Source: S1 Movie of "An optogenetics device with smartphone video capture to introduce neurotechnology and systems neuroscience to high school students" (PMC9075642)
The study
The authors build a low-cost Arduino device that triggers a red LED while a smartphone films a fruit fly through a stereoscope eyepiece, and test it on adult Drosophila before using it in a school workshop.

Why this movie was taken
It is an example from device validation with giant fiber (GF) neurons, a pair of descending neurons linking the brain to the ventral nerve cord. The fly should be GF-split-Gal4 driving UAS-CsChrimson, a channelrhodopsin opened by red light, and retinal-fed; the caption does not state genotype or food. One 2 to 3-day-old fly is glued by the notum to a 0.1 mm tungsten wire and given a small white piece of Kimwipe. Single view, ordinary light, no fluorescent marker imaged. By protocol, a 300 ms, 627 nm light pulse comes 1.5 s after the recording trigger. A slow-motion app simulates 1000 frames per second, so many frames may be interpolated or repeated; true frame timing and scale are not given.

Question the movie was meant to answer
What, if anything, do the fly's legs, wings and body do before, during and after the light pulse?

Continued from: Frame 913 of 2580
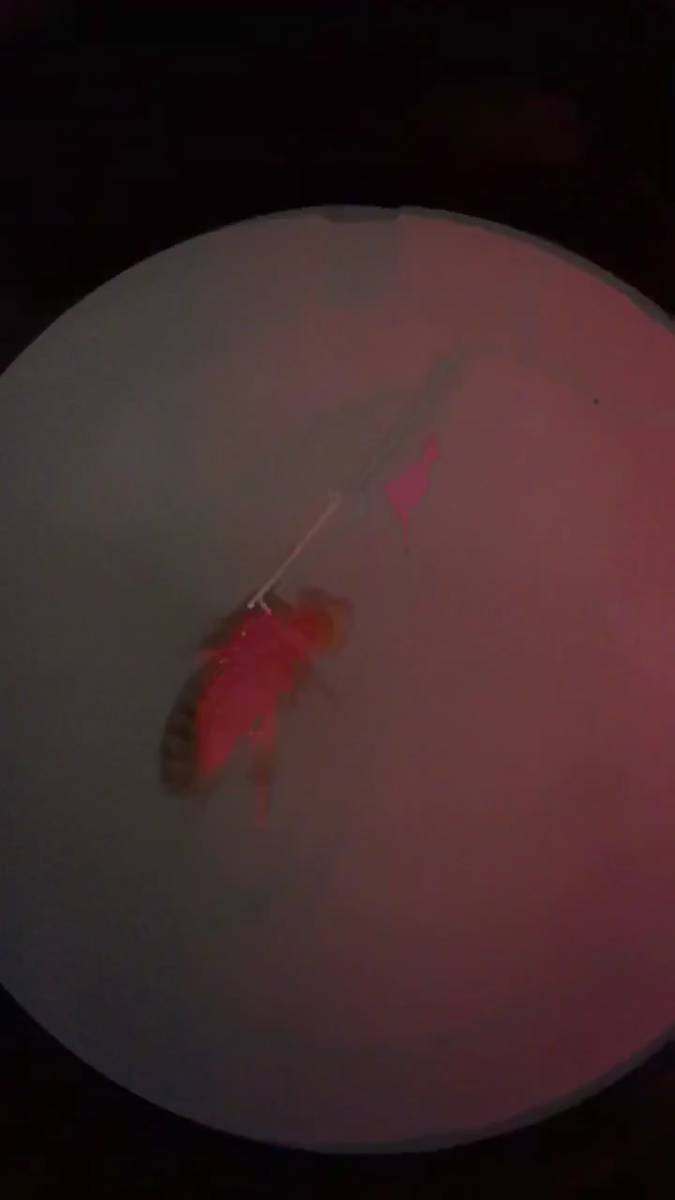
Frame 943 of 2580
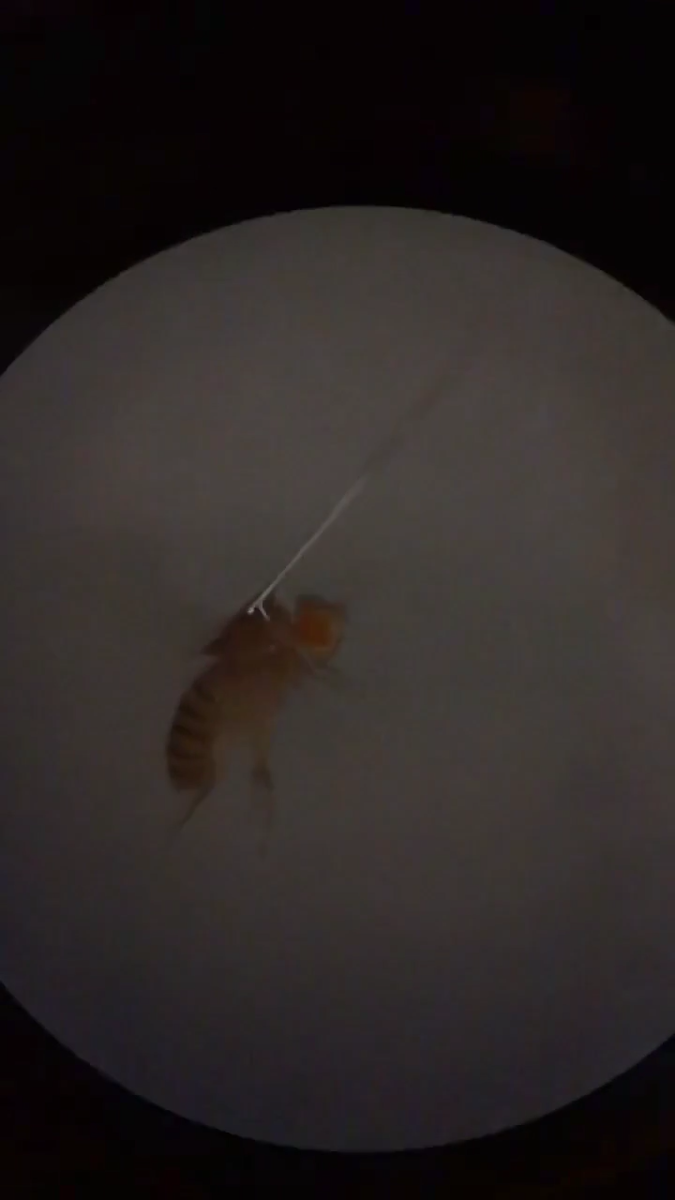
The fly has not returned to its resting posture some 30 movie frames after the red light ended. The banded abdomen stays uncovered, with no wing folded over it, and the legs still hang without the Kimwipe. A faint haze behind the thorax could be a beating wing, but the image is too dark to confirm wingbeats. Flight therefore probably continues, though wings held open without beating would look similar.

A hind leg trails past the abdomen tip. The leg below the thorax hangs with a bend near its end and straightens slightly rather than being drawn in, and a foreleg reaches out below the head. Light offset has thus not triggered an obvious new escape or landing response. The next withdrawal in the leg cycle seen under the light would only now be due, so it is too early to say whether that cycle has stopped.

At the nominal rate, roughly 35 ms have passed since offset, about the time CsChrimson is known to need for much of its closure, so residual depolarization could still contribute. Loss of tarsal contact also persists, which would favour continued flight without giant fiber input.

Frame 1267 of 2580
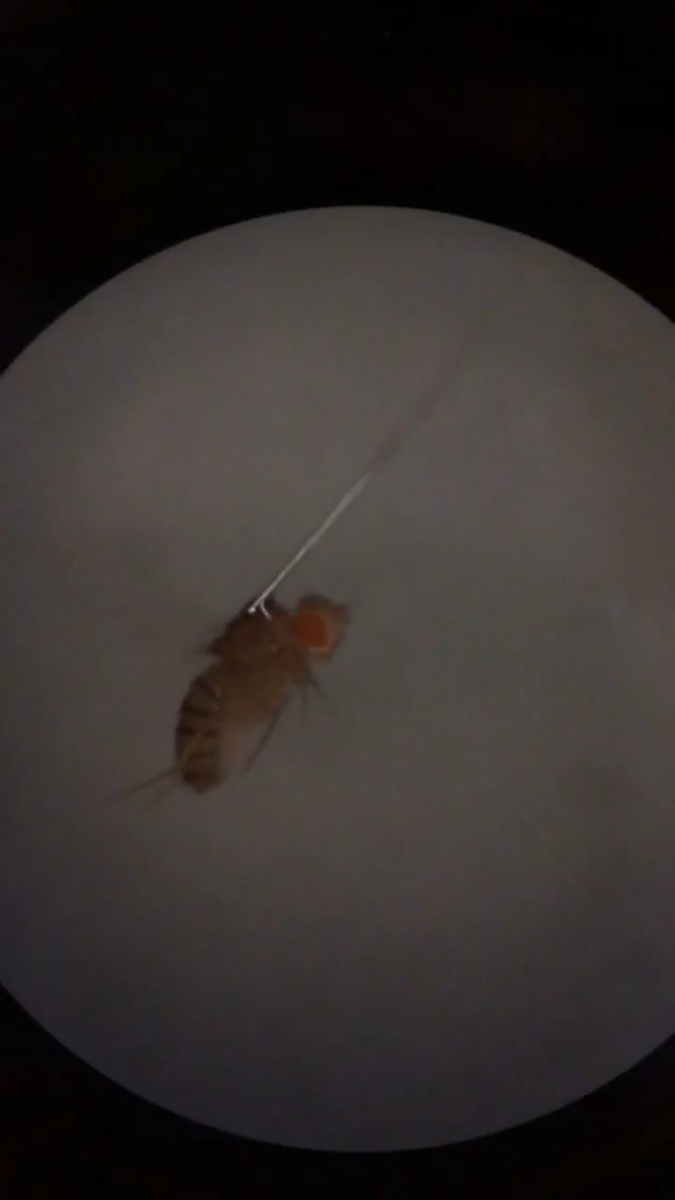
The fly is settling its legs into a more streamlined posture, consistent with flight continuing about 360 ms after the light ended at the nominal rate. Two legs now separate below the thorax, probably the middle pair. They stay extended until about frame 1050, then draw back smoothly together to lie along the abdomen. The hind legs swing from below the abdomen tip to trail behind it. The withdrawals that came about every 40 frames during the pulse do not recur, and the new shift is gradual and mostly one-way. Leg motor circuits are therefore probably moving from flailing to sustained postural control. That the cycle stops soon after the light fits light-driven giant fiber activity having stirred the legs, but flailing that fades on its own would look the same. In other tethered flies, flight commonly brings tucked forelegs and middle legs with trailing hind legs; here the forelegs still hang partly free.

No wings refold over the abdomen, and a faint haze persists behind the thorax, but wingbeats remain unresolved. Most CsChrimson should now have closed, so any continuing flight probably relies on the thoracic flight motor and absent tarsal contact rather than light-driven giant fibers. Lingering arousal could also contribute.

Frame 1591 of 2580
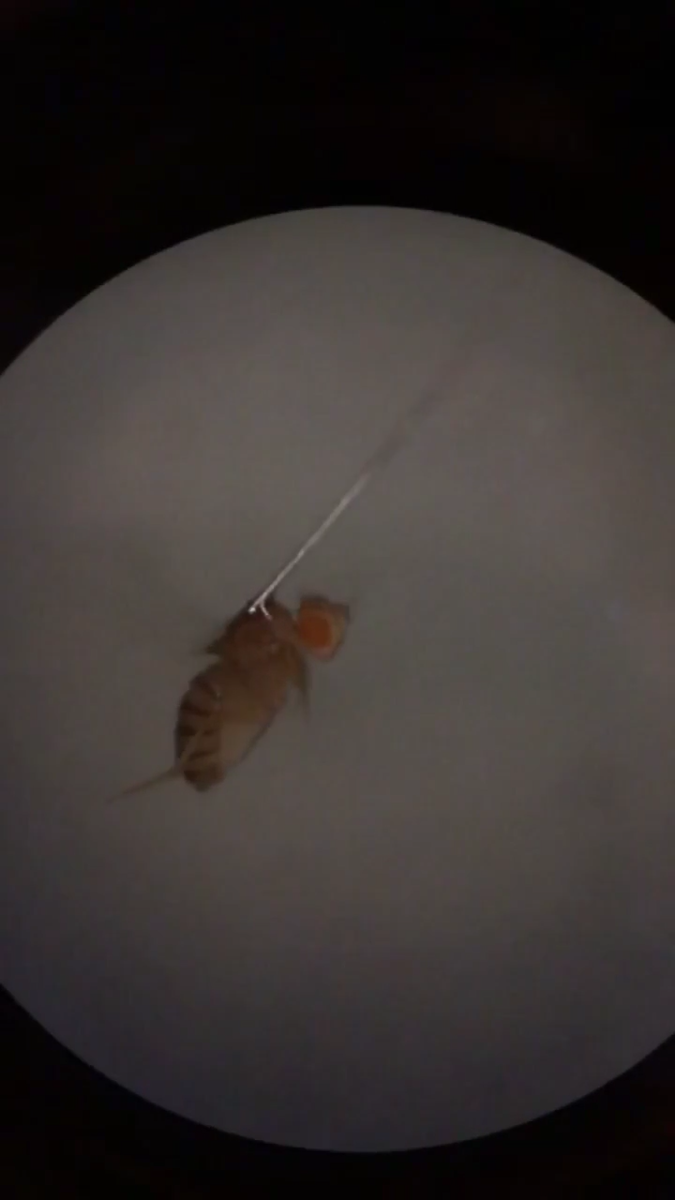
The fly completes the tuck that had only begun, and its legs now hold a compact flight posture. The legs near the head, which still hung partly free, gradually draw in beneath the thorax and then stay close to it. The leg beside the abdomen comes to lie almost flush with it, and the trailing hind legs converge into nearly one line, though overlap could add to that. In free flight such a posture would reduce drag; here it suggests that thoracic leg circuits are maintaining steady flexor tone rather than repeating kicks.

No wing folds back over the banded abdomen, and faint haze remains beside the thorax, so flight probably continues, although wingbeats are still unresolved. At the nominal rate, about 680 ms have passed since light offset, far beyond the expected closure of CsChrimson. The posture has therefore outlasted the direct stimulus, consistent with a triggered, self-sustaining flight state helped by absent tarsal contact. Its persistence does not identify whether giant fibers or visual startle started it.

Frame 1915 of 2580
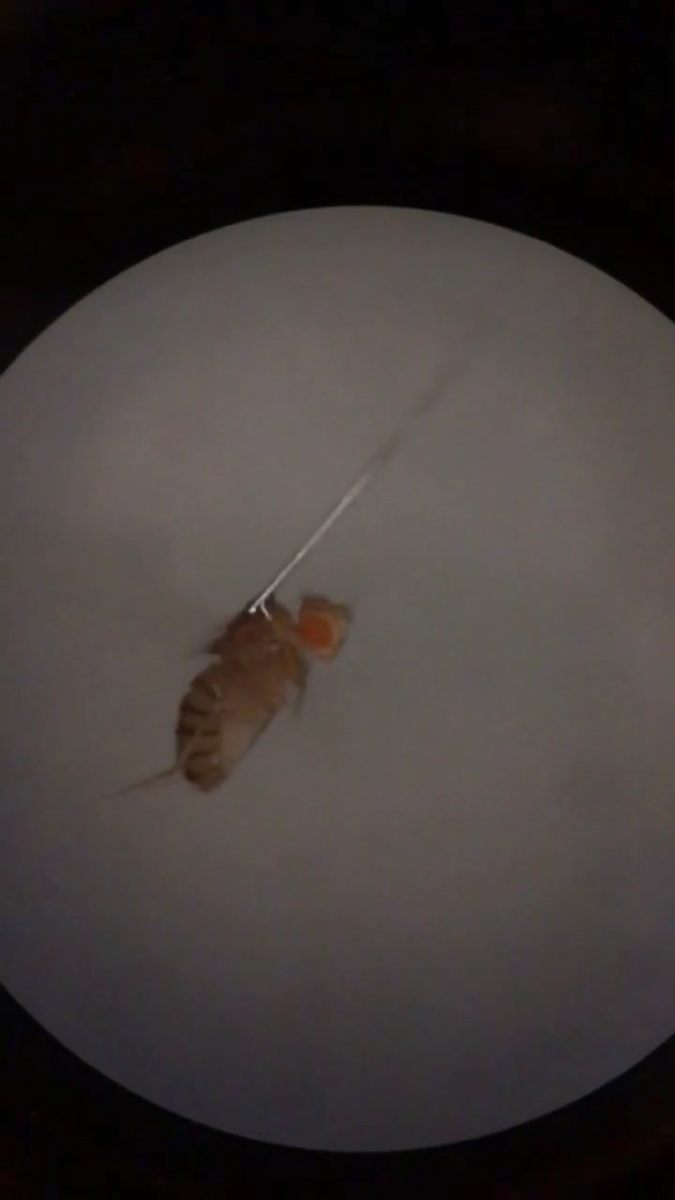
The fly keeps its flight posture with little change, now about one second after the light ended at the nominal rate. The foreleg region beneath the thorax stays tucked, with only a slight bend at the leg tip, and the hind legs remain trailing as a nearly single line that looks a little thinner, probably from closer overlap. No wing refolds over the abdomen, and a faint, variable haze persists beside the thorax. That fits a beating wing, though it is too weak to resolve strokes.

This steadiness favours a maintained motor state over the slow decay of a light-evoked reflex. In other tethered flies, flight can continue for seconds to minutes: ongoing motor neuron firing keeps the power muscles calcium-activated, stretch times the beats, and missing tarsal contact leaves the usual stop signal absent. The same process is probably at work here. The fly shows no landing response or new kick, so nothing yet indicates the bout is ending.

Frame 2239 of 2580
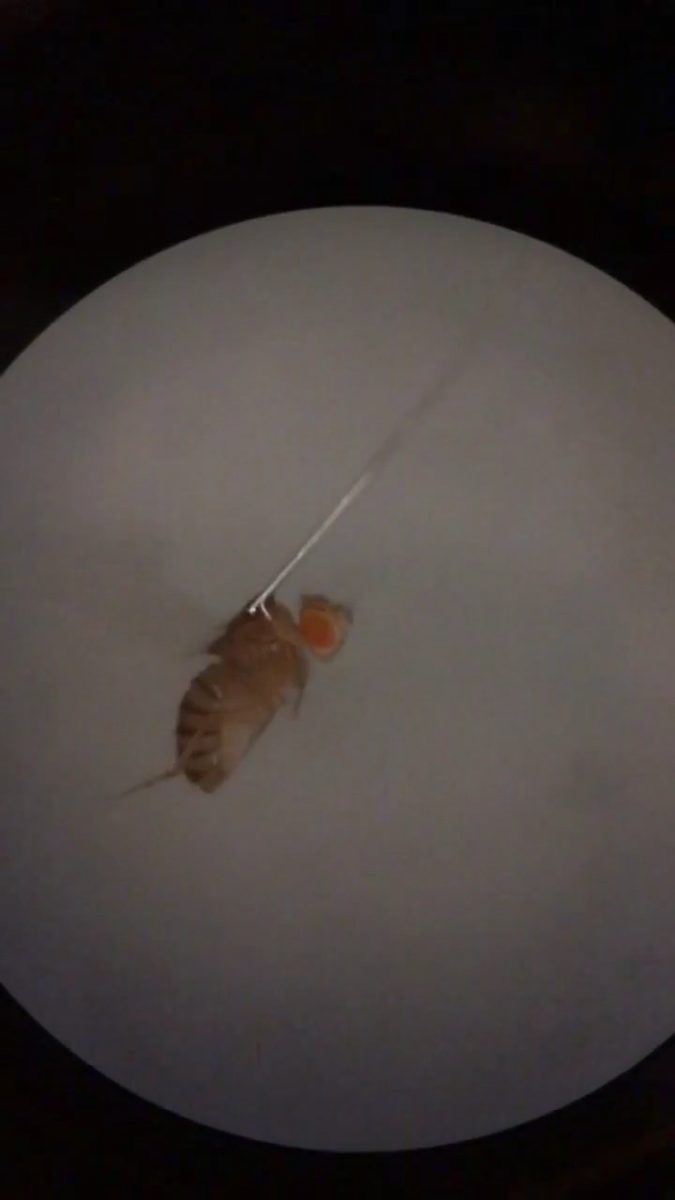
The fly holds the same flight posture, now about 1.3 s after light offset at the nominal rate. The foreleg region stays tucked, with one leg tip still projecting beneath the thorax, the hind legs trail together, and the abdomen and head keep their angles. No landing extension, new kick or wing folding appears.

The faint fan of haze spreading from the wing base shifts in strength and extent without drifting in one direction. That is what an unresolved beating wing sampled at different stroke phases would give, so it modestly strengthens the case for continued flight but says nothing about changes in stroke amplitude or frequency.

The fly has now held this state for over four times the pulse length, so a lingering CsChrimson current is an unlikely cause. Ongoing drive to the power muscles, with no tarsal contact to stop it, probably sustains the bout, whichever pathway started it.

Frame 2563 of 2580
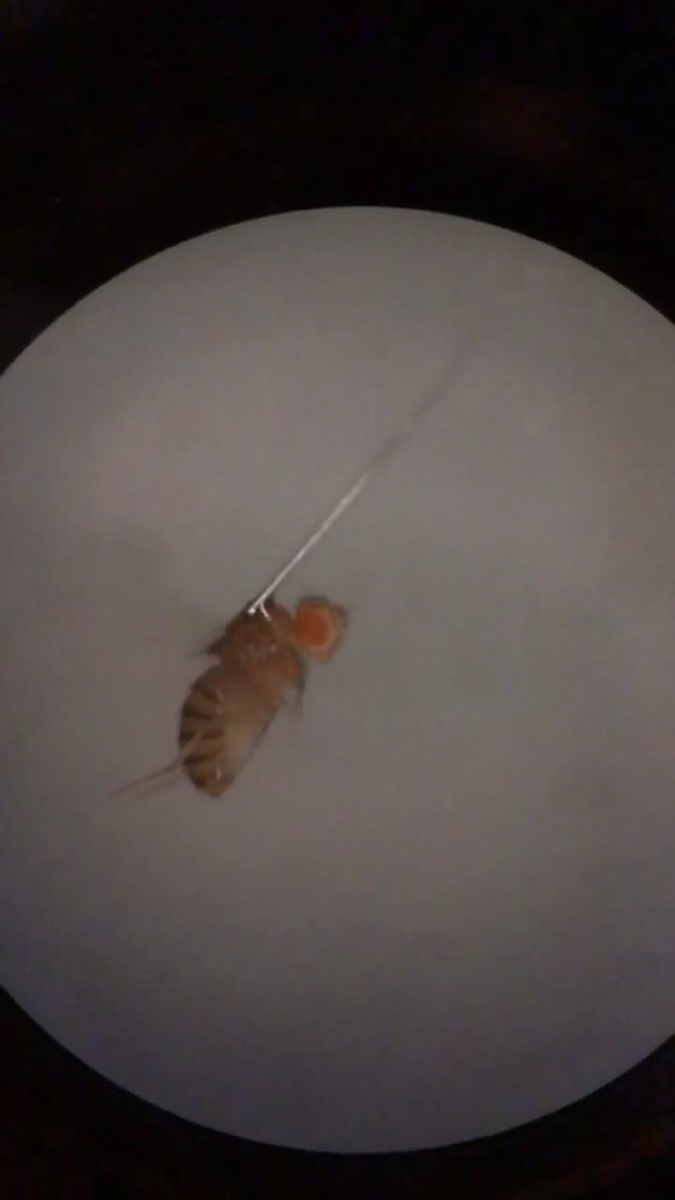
The fly is still in its flight posture as the movie nears its end, about 1.65 s after light offset at the nominal rate, but the hind legs are not locked in place. Their nearly single trailing line separates into two legs, widest around the middle of the interval, then partly closes again. This supports overlap as the reason they looked like one. The head and abdomen tip shift only slightly. In other tethered flies, hind-leg and abdomen movements accompany steering, so this is probably a small postural adjustment, although a slight body roll could also separate the legs.

The forelegs stay tucked, no wing refolds, and the variable haze at the wing base persists, so flight probably continues with no sign of landing. The bout has outlasted the pulse more than fivefold, as expected of a self-sustaining flight motor without tarsal contact. The movie therefore shows a lasting escape-to-flight switch during red light, but without a control it cannot assign the trigger to giant fibers rather than visual startle.

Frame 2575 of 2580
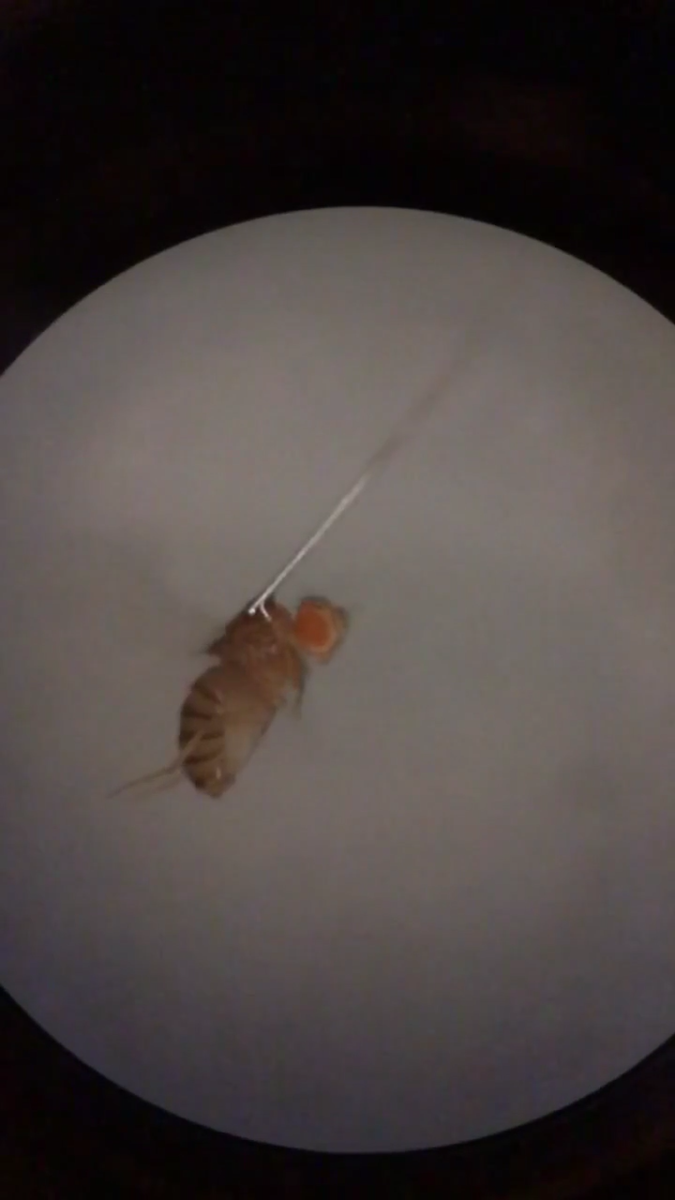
The fly ends the movie still in its flight posture, with no visible landing or return to rest. Over these last 12 movie frames, about 12 ms at the nominal rate, the hind legs stay slightly apart and trailing, the forelegs stay near the thorax, and the head and abdomen hold their angles. Slight softening of the leg tips is too small to call a movement.

The haze beside the wing base changes between frames while the body stays still, as an unresolved beating wing would. In other *Drosophila*, wings beat about 200 times per second, so this interval would span two or three strokes, while posture is set by slower muscle tone.

Because the recording stops before the fly does, the roughly 1.65 s of probable flight after light offset is a minimum. What would end the bout, such as renewed tarsal contact or fading drive to the power muscles, remains untested.

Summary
The fly's giant fibers normally carry looming and mechanosensory alarm signals from brain to thorax, where they excite the jump muscle and, through an interneuron, the wing depressors. Sustained flight also needs the thoracic flight motor, whose stretch-activated muscles time each beat. If CsChrimson and retinal are present, red light should drive the giant fibers directly.

Times are nominal, at 1 ms per movie frame. For about 0.6 s the fly gripped the Kimwipe with wings folded. The pulse ran from about frame 606 to 907–913. The fly kept its grip for about 100 ms; then, between frames 706 and 711, the paper was thrown off and the wings left their resting place. The paper was gone by 721. While the light stayed on, the wings blurred and a leg below the thorax, probably a middle leg, was withdrawn and re-extended about every 40 ms. After offset that cycle stopped, the wings did not refold, and the legs settled into a tucked, trailing posture by frame 1591. Flight very probably continued until the recording ended, about 1.65 s after offset, supported by absent tarsal contact.

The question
The movie answers partly. Before the pulse (frames 1–601), the fly's legs, wings and body are essentially still. During it, the fly first keeps its resting posture (to frame 706), then throws off the paper and opens its wings (711–721), flies, and cycles a leg (withdrawn near 776–781, 816, 851–856 and 901). Afterwards, the legs tuck and trail (1267–1591), and this posture lasts to frame 2575 with small hind-leg movements. The fixed thorax cannot show a jump.

The behavioural switch during red light is clear. The leg stroke that launched the paper is blurred, and the order of leg and wing movement is unresolved. Single wingbeats after offset are not resolved either, but a smooth wing-shaped haze, about 6% darker than before the pulse, fills the place where the wing blurred under the light, and it flickers more than the background. Neural activity is not imaged. In the paper's "Freeze example" movie (S2), a tethered fly without paper kept its wings folded through a similar pulse. Red light and unsupported legs therefore do not always start flight, but that fly is no matched control, and visual startle is not excluded.

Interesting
1. The fly responds about 100–105 ms after light onset, although one giant fiber spike normally reaches the jump muscle in about a millisecond (PMC12115834). This could mean slow optogenetic charging, a slower parallel pathway or visual startle. I am confident of the delay, fairly confident of its size, and unsure of its cause. Muscle recordings with an LED timestamp, varied intensity, and retinal-free or blind flies would test it.

2. The flight-like state outlasts the pulse more than fivefold. The light may trigger a self-sustaining motor state, with lost tarsal contact removing a brake. Persistence of the posture is clear; continued wingbeats are very probable. High-speed or acoustic recording, returning the paper at set times, and giving pulses without paper would test this.

3. A leg cycles about every 40 ms under the light, stops cycling soon after offset, and takes hundreds of milliseconds to tuck. Repeated giant fiber firing may re-extend the middle leg, or unloaded legs may flail at flight onset and then settle. The cycle is clear; the leg's identity is probable and the cause speculative. Jump-muscle recordings, varied pulse length, and comparison with air-puff or paper-removal flight starts would show whether the cycle follows the light or flight onset.

